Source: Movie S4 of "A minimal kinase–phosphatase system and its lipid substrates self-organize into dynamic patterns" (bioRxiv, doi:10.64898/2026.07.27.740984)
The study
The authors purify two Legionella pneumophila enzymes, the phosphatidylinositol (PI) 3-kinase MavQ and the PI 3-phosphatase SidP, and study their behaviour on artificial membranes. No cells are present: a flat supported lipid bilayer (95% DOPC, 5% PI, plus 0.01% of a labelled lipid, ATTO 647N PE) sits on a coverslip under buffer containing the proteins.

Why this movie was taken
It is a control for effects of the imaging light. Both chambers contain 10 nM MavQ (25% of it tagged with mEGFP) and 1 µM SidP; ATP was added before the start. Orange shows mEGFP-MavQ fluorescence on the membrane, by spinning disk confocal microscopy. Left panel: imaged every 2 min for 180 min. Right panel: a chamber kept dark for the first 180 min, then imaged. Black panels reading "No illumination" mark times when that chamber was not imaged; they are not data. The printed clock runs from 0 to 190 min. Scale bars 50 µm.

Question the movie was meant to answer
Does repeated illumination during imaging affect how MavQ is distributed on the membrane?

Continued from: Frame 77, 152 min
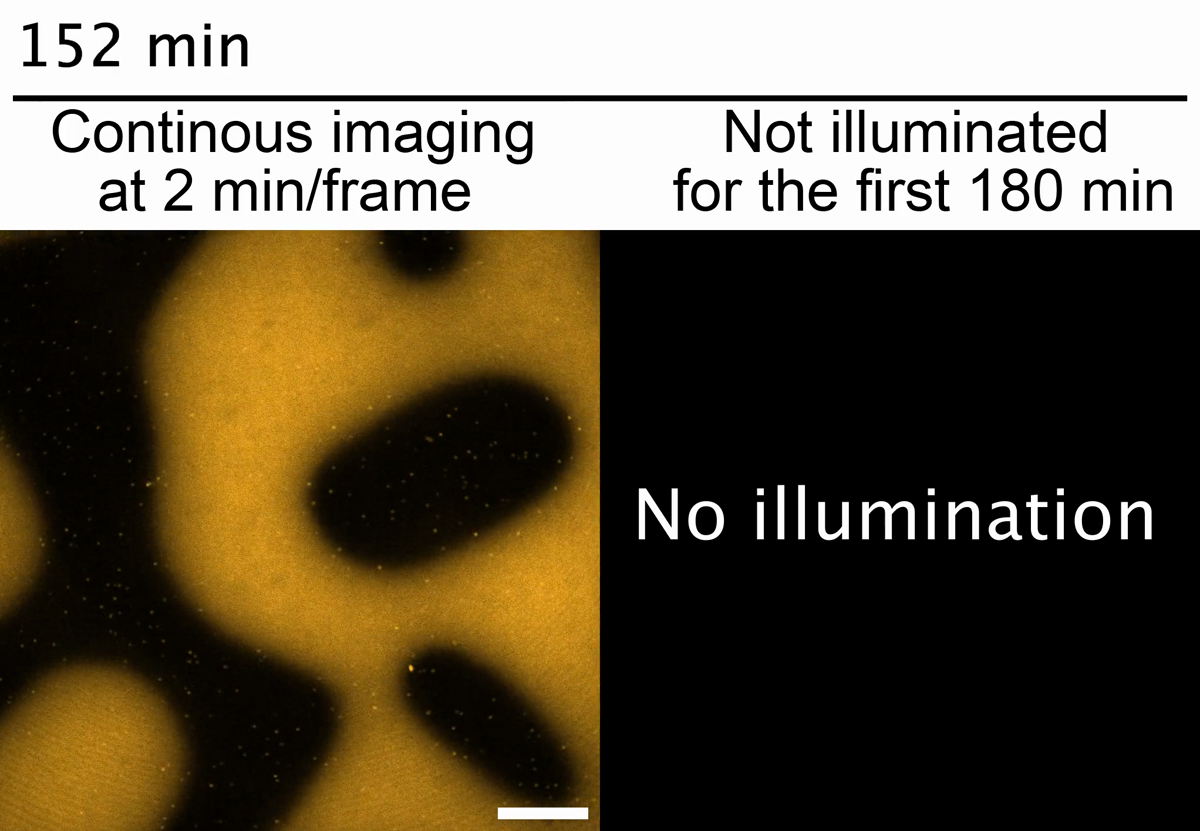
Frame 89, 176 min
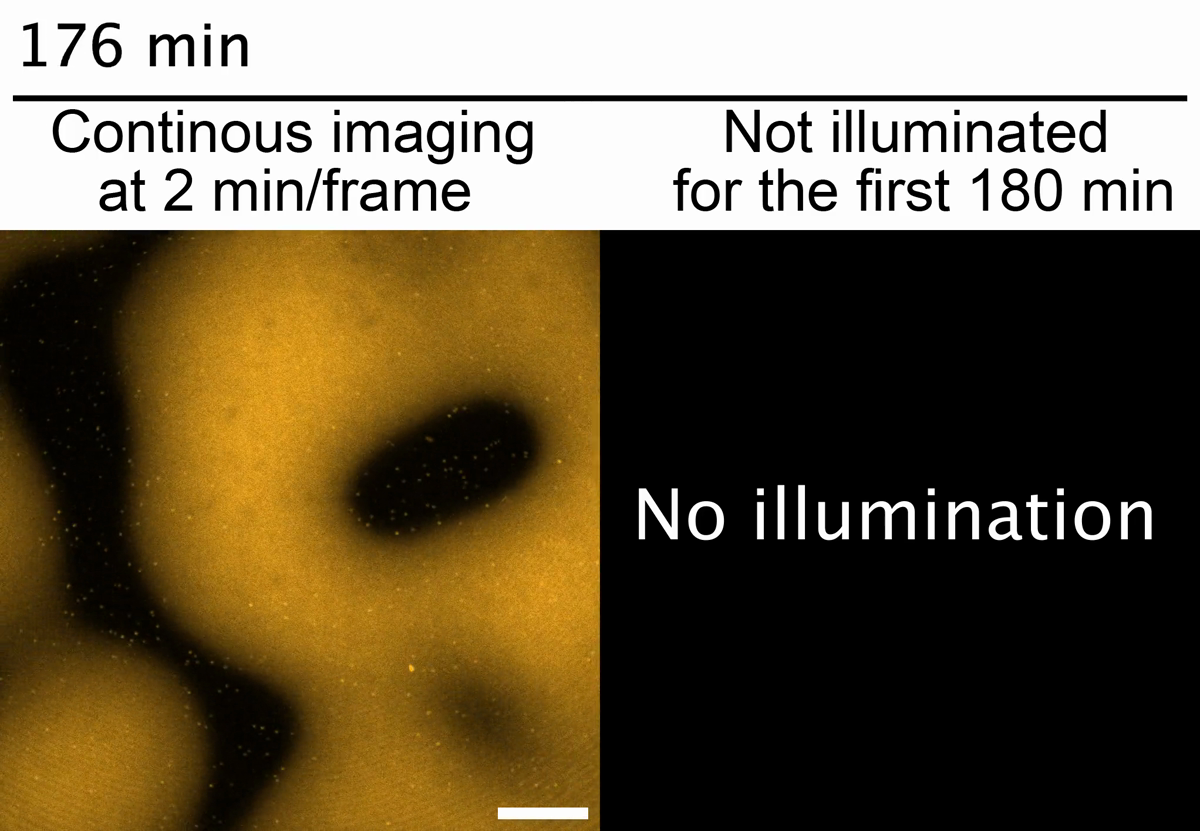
MavQ recruitment now outruns clearing along almost every boundary. Between about 160 and 176 min the upper gap fills, the lower one shrinks to a faint depression, and the capsule-shaped gap loses about a fifth of its length and two-fifths of its area. The advance is a surge: edges speed up from about 0.2 to 0.9 µm/min by 168 min, then slow to 0.5. The smallest gaps vanish first, probably because PI3P diffuses in from all sides. In its last stage, the lower gap fills diffusely as well as shrinking from its edge.

Convex margins advance too: the main territory and both smaller domains expand into the channel between them, and diffuse MavQ links the two smaller ones. Curvature alone, my 152 min account, therefore no longer suffices; the overall balance has probably tipped toward PI3P production, perhaps through declining SidP activity. Total MavQ signal on the membrane rises by nearly a fifth without dimming of domain interiors, so this is net recruitment, not mere spreading. Edges also broaden by about half, suggesting weaker separation between the two states. Light damage could contribute; the dark chamber, due at 180 min, will test this.

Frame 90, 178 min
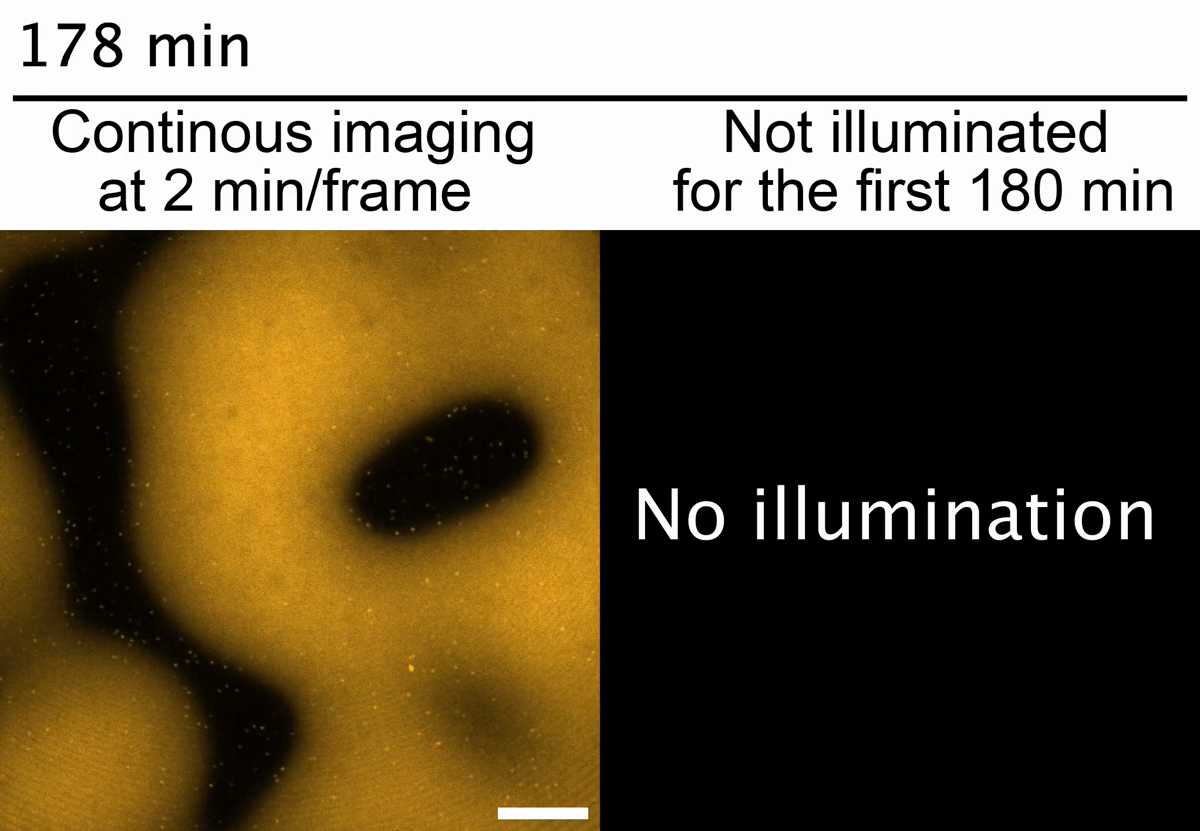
MavQ binding and loss are almost balanced over these two minutes, so the pattern barely changes. The remaining capsule-shaped gap keeps its outline, and the channel toward the two smaller domains narrows little, if at all. The clearest change is in the faint depression left by the lower gap, which becomes slightly shallower as MavQ continues to bind there. That it fades as a diffuse patch, without a sharp edge closing in, suggests PI3P there already supports partial MavQ binding, whereas SidP probably still holds the larger capsule clear.

Many small puncta inside the capsule stay in the same places, so they are probably stuck to the support or to defects rather than diffusing with lipids. This weakens my use of the stationary bright punctum as evidence against membrane drift, since a stuck particle would not report lipid flow. The dark chamber is still unimaged, so light effects remain untested.

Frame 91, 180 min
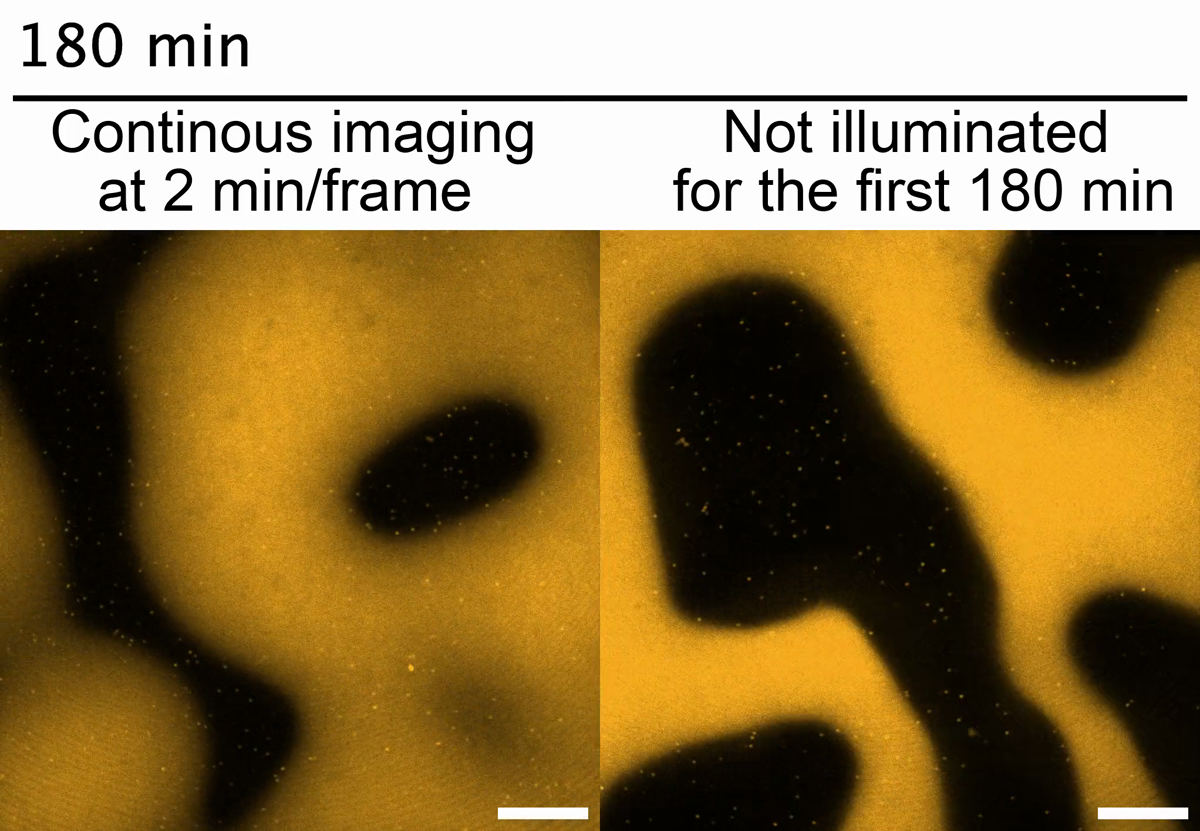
MavQ and SidP have patterned the membrane without imaging light. On its first exposure, the dark chamber already holds broad, smooth-edged mEGFP-MavQ territories separated by cleared gaps. Self-reinforcing MavQ recruitment opposed by SidP therefore remains the likely basis, and light is not needed to form domains or reach this coarse scale. Puncta also lie in these gaps, so they are not a product of illumination either.

The chambers do differ. At half domain brightness, MavQ covers a little under half of the dark field but about seven-tenths of the illuminated one; counting faint skirts, these become about 55% and 80%. Dark-chamber domains are about 40% brighter or more, since their display partly saturates, and their edges about half as wide. Yet signal averaged over each field is similar, so comparable amounts of MavQ may be concentrated in one chamber and spread in the other; bleaching could contribute but is not required. The dark chamber resembles the illuminated one at about 128 min in coverage and edge width. Light could have hastened the later spreading, or chambers and fields may simply vary; one field each cannot decide. The illuminated pattern itself barely changes over these two minutes.

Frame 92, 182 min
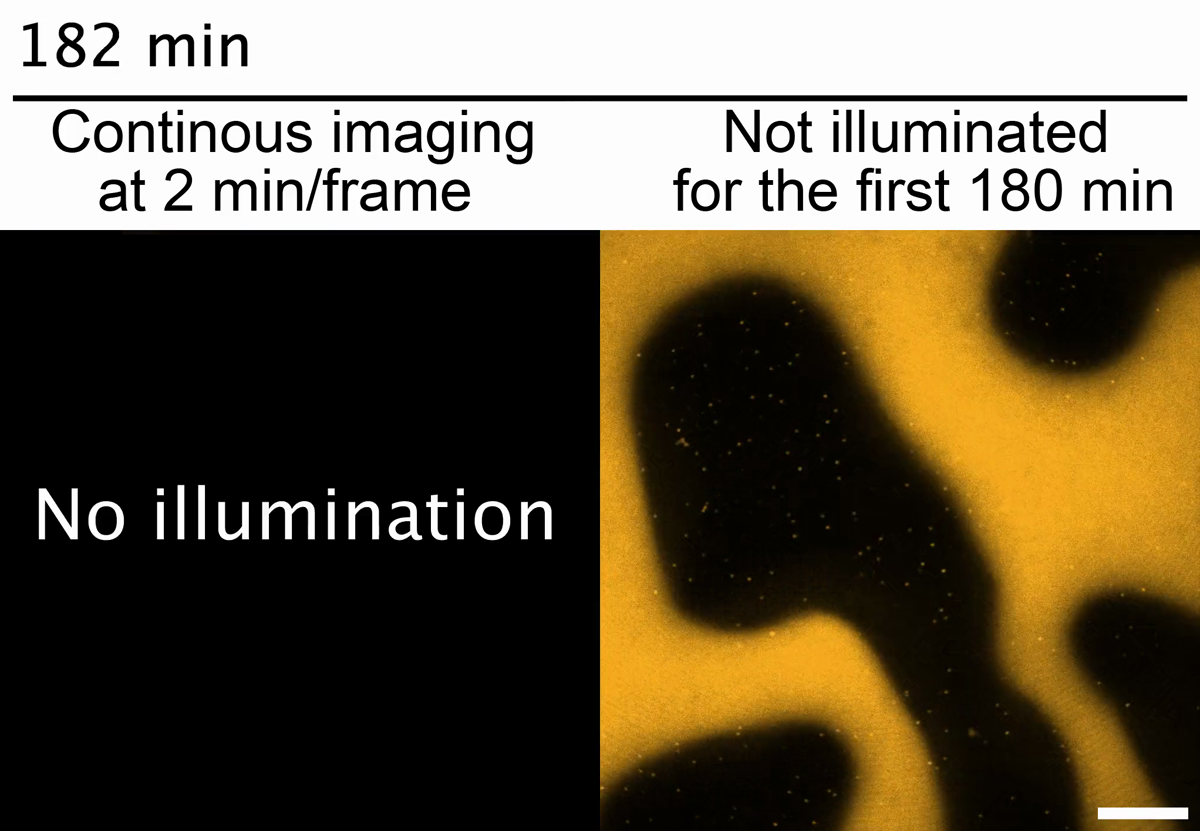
MavQ binding and loss are nearly balanced in the dark-kept chamber too, so its large territories and cleared gaps keep almost the same layout over two minutes. This suggests slow boundary motion does not require a history of repeated exposure, although two frames cannot show the rate before 180 min.

The clearest hint of change is at the convex MavQ tongue projecting into the large gap, where the tip seems to withdraw by a few micrometres. PI3P would probably escape fastest there, as in the other chamber, but the shift is small. MavQ domains also look slightly dimmer, especially toward the upper field and in the narrow strips, and some edges look softer. A little bleaching after the first exposure, a focus change or real MavQ loss could each explain this. The previously illuminated chamber is no longer imaged, so its pattern is unknown from here.

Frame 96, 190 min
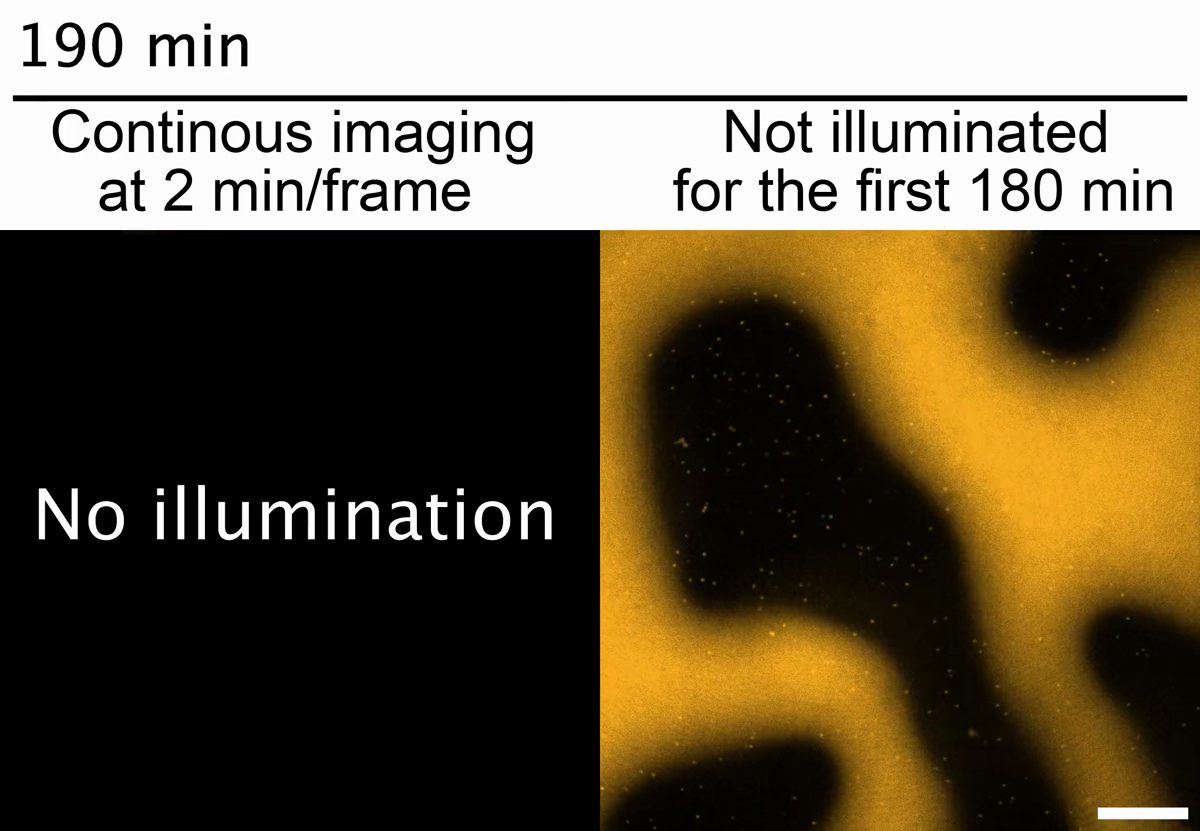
MavQ spreads outward from its domains into the gaps of the dark-kept chamber, with little net recruitment. Since 180 min the faint outer skirt has advanced a median of about 7 µm and the half-brightness edge about 4 µm, some stretches retreating. MavQ signal just outside the old edges more than doubles, while a band up to about 20 µm inside them falls by some 12–19%; the total over the field stays nearly flat. The MavQ tongue's tip flattens and the kinked margin facing it straightens, consistent with PI3P escaping from convex edges and building up in bays. The layout still persists.

Edge width nearly doubles in 10 min while puncta stay crisp and fixed, so defocus is an unlikely cause. MavQ and PI3P may be mixing laterally as production and removal become less sharply separated.

The resemblance to late gap filling in the illuminated chamber is partial: there total MavQ rose and domain interiors kept their signal. Comparable edge softening there took about 35 min, after more than an hour of repeated imaging. Softening here follows first exposure, so light, handling or coincident ageing could each cause it. Repeated illumination is not needed for coarse patterning, but effects on coverage or edge sharpness remain unresolved.

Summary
MavQ makes PI3P from PI, and SidP removes it. MavQ probably binds more where its own product accumulates, so local recruitment competes with clearing, while lipid diffusion and buffer exchange couple neighbouring regions. PI3P and SidP are not shown here; in companion movies a PI3P probe and SidP both concentrate in MavQ domains, so SidP's action is not confined to the gaps.

In the illuminated chamber, MavQ is nearly absent at 0 min. A broad patch appears by 4 min, clears from its middle by 6 min and gives way to separate patches by 8–10 min. Until about 56 min these drift, merge, split and open holes. MavQ domains then coarsen from about 18 at 56 min to 3 at 92, holes stop opening after 84 min, and edges slow steadily, from nearly 4 µm/min at 10 min to about 0.2 at 152. From 80 to about 148 min domains become much denser at almost constant coverage. From about 160 min a surge of recruitment fills small gaps, softens edges and brings coverage to about 70%.

The dark-kept chamber already holds broad territories at 180 min, covering a little under half the field. By 190 min MavQ spreads into the gaps and edges soften, with little change in total signal.

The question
The movie answers partly. Repeated illumination is not needed for MavQ to form domains or reach a coarse pattern: the dark-kept chamber shows smooth territories and cleared gaps on first exposure, similar in scale to the illuminated chamber. This supports treating the coarse pattern as a property of the enzymes.

Smaller effects remain open. The illuminated chamber had greater coverage, dimmer domains and softer edges, but similar signal averaged over the field, so bleaching is not needed to explain the dimness. Chamber variation could be enough: two other continuously imaged chambers of this study, whose composition I could not match, end at 180 min with about 25% and 57% coverage. There is one field per condition here, and the dark chamber's earlier dynamics are unseen, so effects on the early moving domains or coarsening rate are untested.

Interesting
1. MavQ domains change from turnover with hole opening (notably 48–72 min) to smooth coarsening (after about 84 min), while edges slow continuously. The kinase–phosphatase balance may cross from an excitable to a bistable regime. The change is clear; the cause is a guess. Test by adding fresh SidP or ATP late, alongside a PI3P probe.

2. Late edge softening differs between chambers. The illuminated chamber gains MavQ over tens of minutes, whereas the dark one redistributes it and softens within 10 min of first exposure. Shared ageing is possible, but light or handling could drive the second. I am sure of the difference, not its cause. Test by first imaging replicate dark chambers at different times, varying the light dose, and assaying SidP activity.

3. Fixed MavQ puncta multiply about tenfold within the first 4 min, and one sits at the centre of a faint halo at 2 min where the first large patch then appears. A punctum may thus nucleate PI3P feedback, though this is one case. They could be aggregates, or MavQ held at bilayer defects. Test with many earlier, faster recordings, the labelled-lipid channel, and catalytically dead MavQ or omission of ATP.

